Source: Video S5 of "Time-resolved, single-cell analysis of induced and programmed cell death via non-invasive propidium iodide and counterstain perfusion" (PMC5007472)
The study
The authors grow microbes as a monolayer in a microfluidic chamber, supply dyes continuously in the medium, and follow the state of single cells by time-lapse phase contrast and fluorescence microscopy.

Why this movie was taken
It belongs to the baker's yeast (Saccharomyces cerevisiae, commercial strain) experiments. Cells were pre-cultured for 48 h under nutrient-limited (YPD) or starvation (0.9% NaCl) conditions, then perfused with fresh YPD; which pre-culture was used here is not stated. The caption calls the subject a zygote with a bud. Panels, left to right: merge with phase contrast, CALg, PI. Green CALg is calcein made by intracellular esterases from CgAM (28 µM); healthy cells pump it out, and it is retained when ATP-dependent transport fails. Red PI (0.1 µM) enters cells whose membrane is compromised and binds DNA. Printed clock 0.0 to 12.2 h; the methods give 30 min intervals for yeast, but the interval here is uncertain. Scale bar 5 µm.

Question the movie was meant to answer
Do the CALg and PI signals change in the zygote, its bud and the neighbouring cells during growth in fresh medium, and if so, when and where?

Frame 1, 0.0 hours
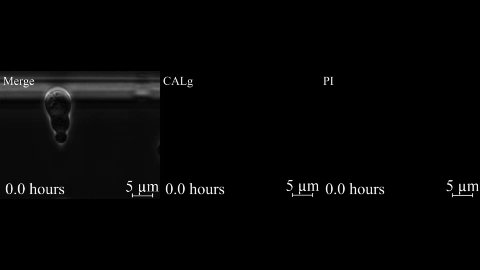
The subject is a budding yeast that the caption calls a zygote, the diploid made when two haploid cells of opposite mating type fuse. It sits against the chamber wall as a chain: a large rounded lobe about 6 to 7 µm across, a narrower middle lobe, and a small terminal bud about 3 µm across. The outline fits two joined mating partners plus a bud, but an unseparated mother and daughter budding again would look similar, and fusion itself is not shown.

In a growing yeast, polarized secretion carries membrane and wall material into the bud, while the plasma membrane keeps PI away from DNA. Esterases cleave CgAM to calcein, which ATP-driven transporters export. The experiment therefore tests two things separately: CALg retention reports failing transport, and PI staining reports a breached membrane. Fresh YPD after the 48 h pre-culture asks which compartments resume growth and which fail.

At time zero neither dye is detectable in any lobe. That fits an intact membrane and working efflux, though CALg would also be dark if little dye had been loaded or cleaved yet. The granular texture of the large lobe probably reflects vacuoles and storage granules. The medium beside the chain is empty, leaving room for daughters.

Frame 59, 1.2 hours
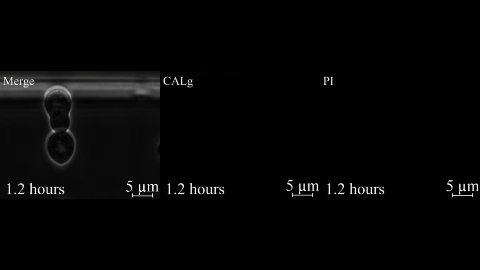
The terminal bud is growing quickly, so this yeast is metabolically active in fresh YPD. In 1.2 h the bud goes from about 3 µm to roughly 7 by 8 µm, more than a tenfold gain in volume, while the two older lobes barely change size. That asymmetry is typical of budding: in yeast generally, actin cables carry secretory vesicles into the bud, and septins help confine growth there. The neck here stays much narrower than the bud. Volume is added fast until about 0.7 h, then more slowly, as expected when a bud nears mother size. The distal tip becomes tapered, perhaps because insertion remains biased toward it. The paler centre of the bud may be a vacuole or simply phase contrast from a thicker cell.

Neither CALg nor PI appears. Such growth needs turgor and ATP, so an intact membrane and working efflux are now more plausible, although slow dye loading is not excluded. Separation of the bud is not visible.

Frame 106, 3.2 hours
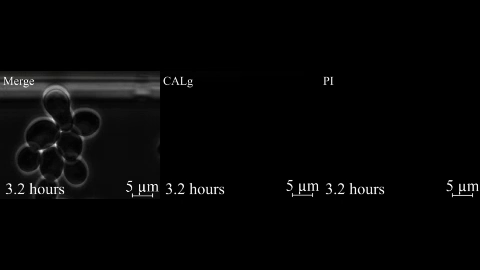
The yeast has passed through two rounds of budding, going from two cell bodies to about eight, so fresh YPD supports fast proliferation. By 1.7 h the zygote and its first daughter each carry a bud. These buds near full size by 2.2 h, and by 2.7 h a second wave is starting. By 3.2 h all four older cells, including the new daughters, have a bud. That near-synchrony fits daughters large enough to pass Start without a long G1 delay.

The two older lobes together yield only one bud per round, supporting a single fused cell over an unseparated mother and daughter. The first daughter buds at its tip, opposite its birth end, the bipolar pattern typical of diploids; commercial baker's yeast is often diploid or polyploid anyway, so this does not prove mating. The growing cells swing apart but stay clustered.

CALg and PI remain undetectable in every cell, consistent with working efflux and intact membranes.

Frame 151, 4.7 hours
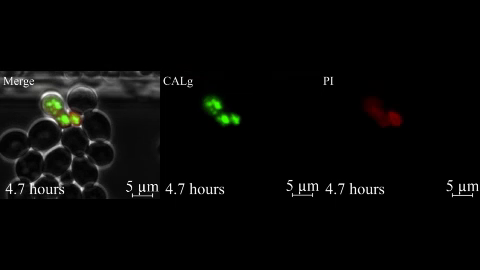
The zygote and its newest bud are dying, while the rest of the clone keeps growing. At 3.7 h both dyes are still absent. By 4.2 h a new bud, about 3 to 4 µm across, is visible on the middle lobe. It is the zygote's fourth, after those first seen at 0.0, 1.7 and 2.7 h. CALg fills bright patches in it and in both zygote lobes, reporting failed export. PI is strongest in the bud, weaker in the middle lobe and barely present in the large lobe. By 4.7 h CALg is brighter and PI has risen through both lobes, but the bud still leads and has stopped growing.

This gradient suggests that the membrane failed first in the bud, where the wall is young, and that damage or dye then passed through an open neck. The authors' caption also puts the bud's death first. Which dye rose first is not resolved. The patchy CALg suggests calcein held in vacuoles or other organelles. The large lobe looks slightly shrunken, consistent with lost turgor.

The chamber edge beside the zygote fills with blurred, changing material in the same interval, so an outside disturbance cannot be excluded. Earlier daughters stay unstained and enlarge, so failure is not chamber-wide, and working efflux better explains their darkness than missing dye. The cause of death is not shown.

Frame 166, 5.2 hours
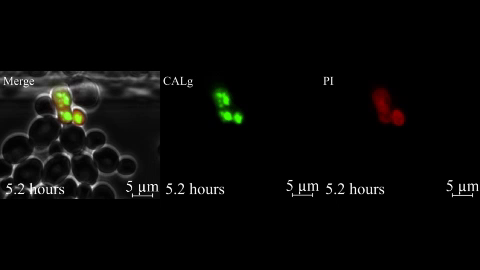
The dying zygote and its bud take up more PI while their neighbours go on budding. PI now fills both zygote lobes much more evenly and the bud remains brightest, so the barrier defect spreads or deepens over about half an hour. The lobes filling after the bud still fits entry from the bud side, but a separate leak in each lobe is possible. PI spreads broadly rather than marking only a nucleus, probably because it also binds RNA in the cytoplasm.

CALg stays in bright patches that PI largely surrounds, which supports calcein trapped in vacuole-like compartments whose membranes outlast the plasma membrane. The large lobe narrows from roughly 5.5 to 5 µm, consistent with further turgor loss, although it has also been turned. The bud rounds without clear enlargement as a crowding neighbour shifts away.

Several small new buds lie among unstained cells, even ones touching the corpse, so neither death nor retained dye is spreading to neighbours.

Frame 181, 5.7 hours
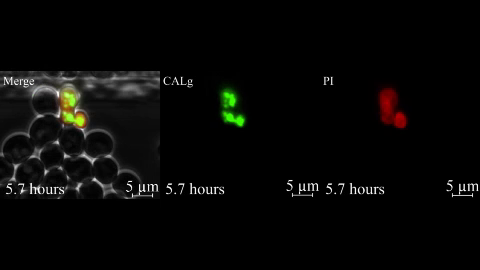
The zygote and its bud remain dead-looking and joined, while living neighbours turn their buds into near-full-sized cells. PI keeps rising in every dead compartment, by nearly 40% in the large lobe and a little under 30% in the middle lobe and bud. The bud is still brightest, but its lead is shrinking, so dye is still entering and binding throughout the corpse.

CALg in the middle lobe and bud, separate half an hour ago, now meets across the neck. An open neck would explain this, meaning the bud had not completed cytokinesis when it failed. Calcein may have passed through it, or a shared vacuole-like compartment may lie in it; in other work vacuoles enter yeast buds while they are small (PMC8627559). The pair has also turned slightly, and blur between two brightening patches could bridge the gap. Elsewhere CALg keeps its patchy pattern, so some internal compartments still hold calcein.

The small unstained cell beside the corpse widens from about 5 to 7 µm, nearly tripling in volume, and another next to the large lobe also enlarges. The large cell on the zygote's open side is gone, probably carried away by flow. No neighbour gains either dye.

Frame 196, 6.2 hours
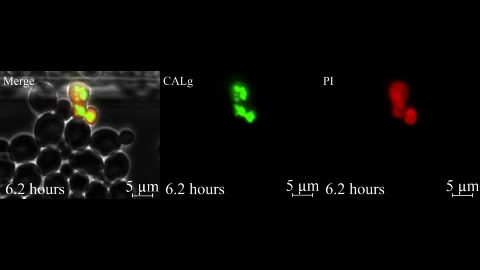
The living yeast start another wave of budding, while the zygote and its bud remain an inert, PI-stained corpse. The cell nearest the open medium now carries a bud about 3.5 µm wide where none was visible half an hour ago. A similar small bud, its parent unclear, appears beside the corpse, and more emerge between packed neighbours. Small buds were last common about an hour earlier, so the clone seems to cycle rapidly and still partly in step.

The corpse shifts almost 3 µm away from the new bud beside it, probably pushed by its growth and the crowding cells. Zygote and dead bud move as one body, and CALg spans their neck more strongly. That favours an open connection over chance alignment, although the pair has hardly turned, so this is a weak test. CALg patches keep almost the same arrangement, so internal barriers or immobile contents still hold calcein. PI rises by about a third in the large lobe, a quarter in the middle lobe and only about 15% in the bud. The bud's uptake is slowing while the large lobe catches up, as expected if the bud became permeable first. No neighbour shows clear CALg or PI, even those touching the corpse.

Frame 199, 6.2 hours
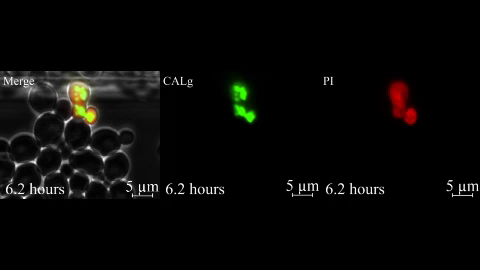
The yeast show no biological change here: the clock still reads 6.2 hours, and the zygote, its dead bud and every neighbour keep the same outlines and dye patterns. This is probably the same time point shown again, so it cannot count as extra evidence that the corpse is stable or that the living cells have paused budding.

The state it repeats is still informative. PI fills both zygote lobes and is strongest in the dead bud, while CALg stays in patches and bridges the neck, so a breached plasma membrane coexists with calcein that has not washed out. The small bud beside the corpse has at most a faint PI-like tint in the merge and no clear signal in the PI panel. That is more likely glow from the bright corpse than a membrane failure in the bud.

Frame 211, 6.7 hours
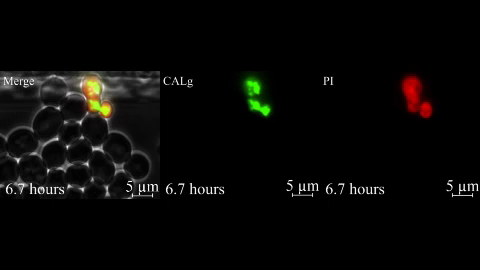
The living yeast are filling the buds they had just started, and their growth pushes the dead zygote aside. The bud beside the corpse widens from about 4 to 6.5 µm, and the one facing the open medium from about 3.5 to 6 µm, roughly a four- to fivefold volume gain in half an hour. Small buds between packed cells have also enlarged, and few new ones are visible, so the clone still looks partly in step. Tightly packed neighbours now meet along flattened faces, probably because turgor-driven growth presses them together.

The corpse moves almost 4 µm away from the growing bud, with its zygote lobes and dead bud still joined. CALg keeps its patches and bridge across the neck. PI rises by about a fifth in the large lobe but hardly changes in the bud or middle lobe, so the large lobe now overtakes the bud as the strongest compartment. The bud probably filled first and is levelling off, whereas the large lobe holds more nucleic acid in a thicker body and takes longer to stain. The adjacent bud's rapid growth without clear PI staining supports reading its earlier faint tint as glow from the corpse.

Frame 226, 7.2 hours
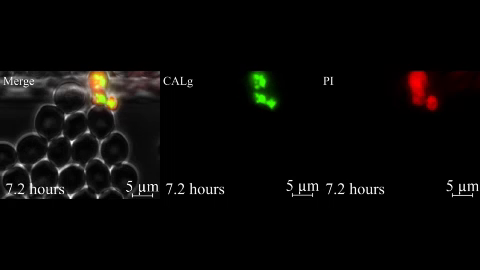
The living yeast have mostly finished enlarging their latest daughters, and the clone settles into closer, more regular packing. The small cells wedged between older ones at 6.7 hours give way to a fairly even array about 6 to 8 µm across, with few if any new small buds, as expected between two budding waves. Cells have slid past one another, so not every lineage can be followed; growing cells under turgor probably shove the loosely held ones into the gaps. Of the two cells between the clone and the chamber edge, only one blurred outline is clear, so they may overlap or one has left.

The same crowding moves the corpse about 2 µm into the bright band, dead bud still attached, until its large lobe reaches the border of view. That band is therefore not a solid barrier here and may be the step to a deeper channel. PI rises again in the large lobe, extending its lead, while the bud gains little and the middle lobe stays level; faint PI haze along the band may add part of the rise. CALg keeps its patches, but its bridge at the neck looks thinner, perhaps from a slight turn. Living neighbours stay unstained.

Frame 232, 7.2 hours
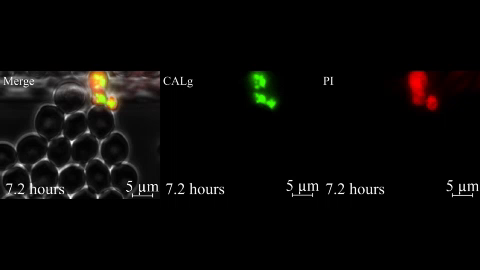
The yeast show no biological change here: the clock still reads 7.2 hours, and the corpse and every neighbour keep the same outlines and dye patterns. This is probably the same time point repeated, so it adds no evidence about how long the corpse stays stable or whether budding has paused.

The repeated state does refine one point. PI dips to a dark gap at the neck between the middle lobe and the dead bud, while CALg still crosses it. The neck therefore seems to hold little PI-bound nucleic acid, and a calcein-filled, vacuole-like compartment probably lies in it, though blur from the bright lobes could also bridge so narrow a gap. The living cell pressed against the middle lobe shows no clear signal in either dye panel, so contact with the corpse has not visibly compromised it.

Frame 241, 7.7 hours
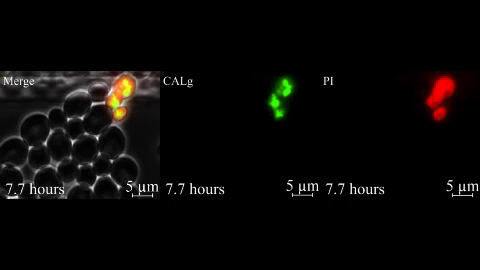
The living clone starts another budding wave. At least five or six small cells or buds, about 3.5 to 5 µm across, now sit in gaps between larger cells, where the previous array was nearly even. Small buds were last common at about 6.2 hours, so this round took roughly 1.5 hours, close to the doubling time known for healthy yeast in rich medium and longer than the roughly one-hour gaps before it. The clone is still partly synchronous, although parentage is often hidden by packing.

As these buds push cells apart, the corpse is displaced by about 5 µm and turns by roughly 40 degrees as one unit, dead bud still attached. The shared wall at the neck evidently holds even though both compartments are dead. PI jumps by more than half in the middle lobe, which had been level for an hour, and rises slightly in the bud; the turn may account for part of this by changing the depth viewed. The large lobe remains strongest. CALg keeps its patches, but its bridge at the neck falls to about half, so the earlier bridge depended partly on how the pair lay and is weaker evidence for an open neck. The small cell beside the corpse shows only a faint PI tint, no stronger than nearby haze.

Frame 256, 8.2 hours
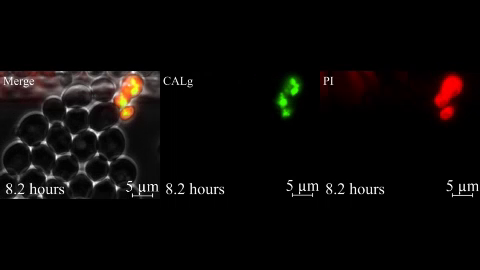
The living clone fills the buds started half an hour ago and packs into a more even array. Small cells between larger neighbours widen from about 4 to 5.5 µm, roughly a two- to threefold gain in volume, and the one beside the corpse grows similarly. Few new buds are visible, so this looks like the growth phase between budding waves. Cells at the chamber edge now overlap the bright band, as the corpse already did, so growth behind them is probably pushing them out of the monolayer.

That growth shifts the corpse about 2 µm toward the open medium, dead bud still attached. PI rises modestly and to a similar degree in the middle lobe and bud, so nucleic acid there is still binding dye; the large lobe is too near the signal's ceiling to judge. CALg keeps its patches but dims slightly in the large lobe and bud, perhaps because calcein is starting to leak, though bleaching or a slight tilt could do the same. Its bridge at the neck stays as weak as after the turn. Faint PI haze along the chamber edge outlines no stained cell and is probably background. Neighbours show no clear staining.

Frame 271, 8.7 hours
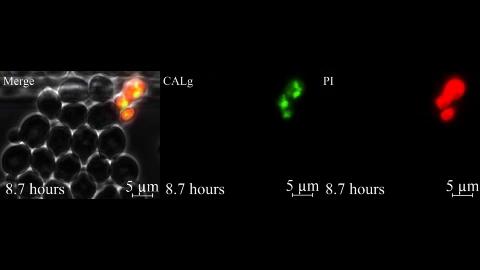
The dead zygote is losing calcein while its PI stain holds, so the internal compartments that kept CALg are probably now leaking. CALg falls by about a third in the dead bud and a fifth in the large lobe, while the patch in the middle lobe stays brightest. Bleaching should dim all patches in proportion, but the brightest ones had reached the signal's ceiling, which hides their first losses, so this unevenness does not yet separate leakage from bleaching or a change of tilt. PI stays strong in all three compartments, as expected for dye bound to nucleic acid in cells that remain permeable. The PI haze along the chamber edge is nearly gone while the corpse is still bright, which supports reading it as background.

The living clone keeps growing. A cell at its outer edge now carries a bud about 3 µm wide, where none was visible half an hour ago, and a small cell near the band widens from about 5 to 6 µm. Few other new buds are clear, so this may be an early start to the next wave or loosening synchrony. Neighbours remain unstained.

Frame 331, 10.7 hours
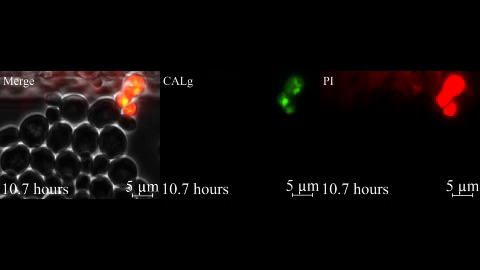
The living clone appears to stall for about an hour, then starts another budding wave. Cells, the corpse and the edge bud, still about 3 µm wide, hardly change until 9.7 hours. The blurred material along the chamber edge, which had been replaced every half hour, also nearly stands still. Either these frames lie closer in time than the clock says, or flow and growth paused together, as a brief interruption of supply might do. By 10.2 hours the edge bud has grown and new ones appear, and by 10.7 hours several of 3 to 4 µm fill gaps, including one beside the dead bud. That is at least an hour later than the earlier rhythm of 1 to 1.5 hours predicts.

The neighbour beside the corpse probably formed the bud that now presses the dead bud toward the middle lobe, without separating them. Three cells near the edge disappear after 10.2 hours, probably carried off by flow.

In the corpse, CALg keeps fading until 9.7 hours, most in the bud and large lobe, then total CALg holds steady while the middle lobe brightens slightly. Bleaching by each exposure would not stop like this, which favours leakage from separate compartments, though focus may contribute. PI stays strong. Its returning haze fills no cell, and living neighbours remain unstained.

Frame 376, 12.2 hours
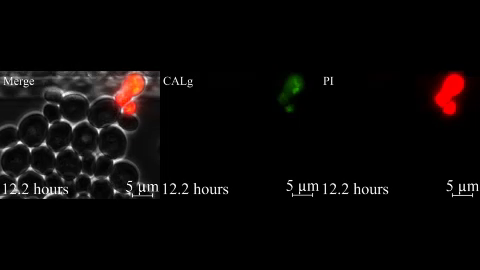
The dead zygote loses most of the calcein from its last strong store, while the living clone grows unusually slowly. CALg in the middle lobe stays bright until about 11.2 hours, weakens by 11.7 and is nearly gone by 12.2, whereas dimmer patches persist in the large lobe and dead bud. This loss from the brightest compartment further favours delayed leakage through a vacuole-like membrane over uniform bleaching. PI still fills all three compartments, though its near-saturated display would hide small changes.

The buds beside the corpse and near the wall widen only from about 4 to 5 µm in 1.5 hours, less than a doubling in volume; earlier buds gained fourfold in half an hour. Few new buds appear. This second slowdown makes poorer nutrient supply or another shared stress plausible, but the cause is not shown. Paler interiors in some cells could be vacuoles or a focus change. Neighbours stay unstained, so slow growth has not meant detectable efflux or membrane failure.

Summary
A yeast keeps PI out with an intact plasma membrane and exports calcein with ATP-driven transporters, so the two dyes report different failures. In fresh YPD the captioned zygote resumed growth at once. Its bud reached near-mother size by 1.2 h, and two rounds of budding gave about eight cell bodies by 3.2 h, all unstained. Between 3.7 and 4.2 h the zygote and its fourth bud acquired patchy CALg and PI, with PI strongest in the bud, weaker in the middle lobe and weakest in the large lobe. PI then rose steadily in both lobes, and the large lobe overtook the bud by 6.7 h. The bud stopped growing and stayed attached.

The surrounding cells, presumably mostly its descendants, kept budding about every 1 to 1.5 h and pushed the corpse around. They seemed to pause at 8.7 to 9.7 h, when the material along the chamber edge also stood nearly still, so uneven frame timing or a halt in supply could explain it. Growth was slow after 10.7 h. CALg faded unevenly in the corpse after about 7.7 h, while PI stayed strong to 12.2 h.

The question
Yes, both signals change, but clearly only in the zygote and its fourth bud. Both are absent through 3.7 h and present at 4.2 h, so transport and membrane barrier failed within one frame interval and their order is unresolved. PI leads in the bud from 4.2 to 6.2 h while also rising in the lobes; the large lobe leads from 6.7 h, and the signal nears its ceiling by 7.7 h. CALg peaks at about 6.2 to 6.7 h and declines by 12.2 h. The first bud, seen at 0.0 h, became an unstained daughter, and neighbours show no clear staining, even touching the corpse. The movie answers where and roughly when clearly, but dye order and cause of death only partly; it follows one zygote.

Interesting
1. PI led in the young bud and fell off along the zygote. The bud's new wall or neck may have burst, with damage reaching the zygote through an open neck, as the authors' caption proposes. In other work, zygotes lacking the wall sensor Wsc1 usually lyse with a small bud, and osmotic support suppresses the death (PMC8703914); nothing here shows such a defect. Moderately sure of the order, unsure of the cause. Test: image every minute with septin and plasma-membrane markers, and ask whether sorbitol prevents death.

2. Calcein stayed in patches for hours after PI entry, then faded patch by patch, with the middle lobe holding out until after 11.2 h. Vacuole-like membranes may outlast the plasma membrane, so in dead cells CALg may report internal sealing rather than transport. Moderately sure: total CALg held steady from 9.7 to 11.2 h, which bleaching by each exposure does not predict, but focus could contribute. Test: add a vacuole-membrane marker and vary the light dose.

3. The founder died after three daughters, which showed no staining while in view. It may have kept damage from the 48 h pre-culture, or a mating-related wall weakness may have persisted, though 96% of wild-type zygotes formed colonies in one study (PMC8703914). Low confidence from one case. Test: compare death rates of many zygotes, unmated mothers and daughters, after both pre-cultures, with an aggregate marker such as Hsp104-GFP.

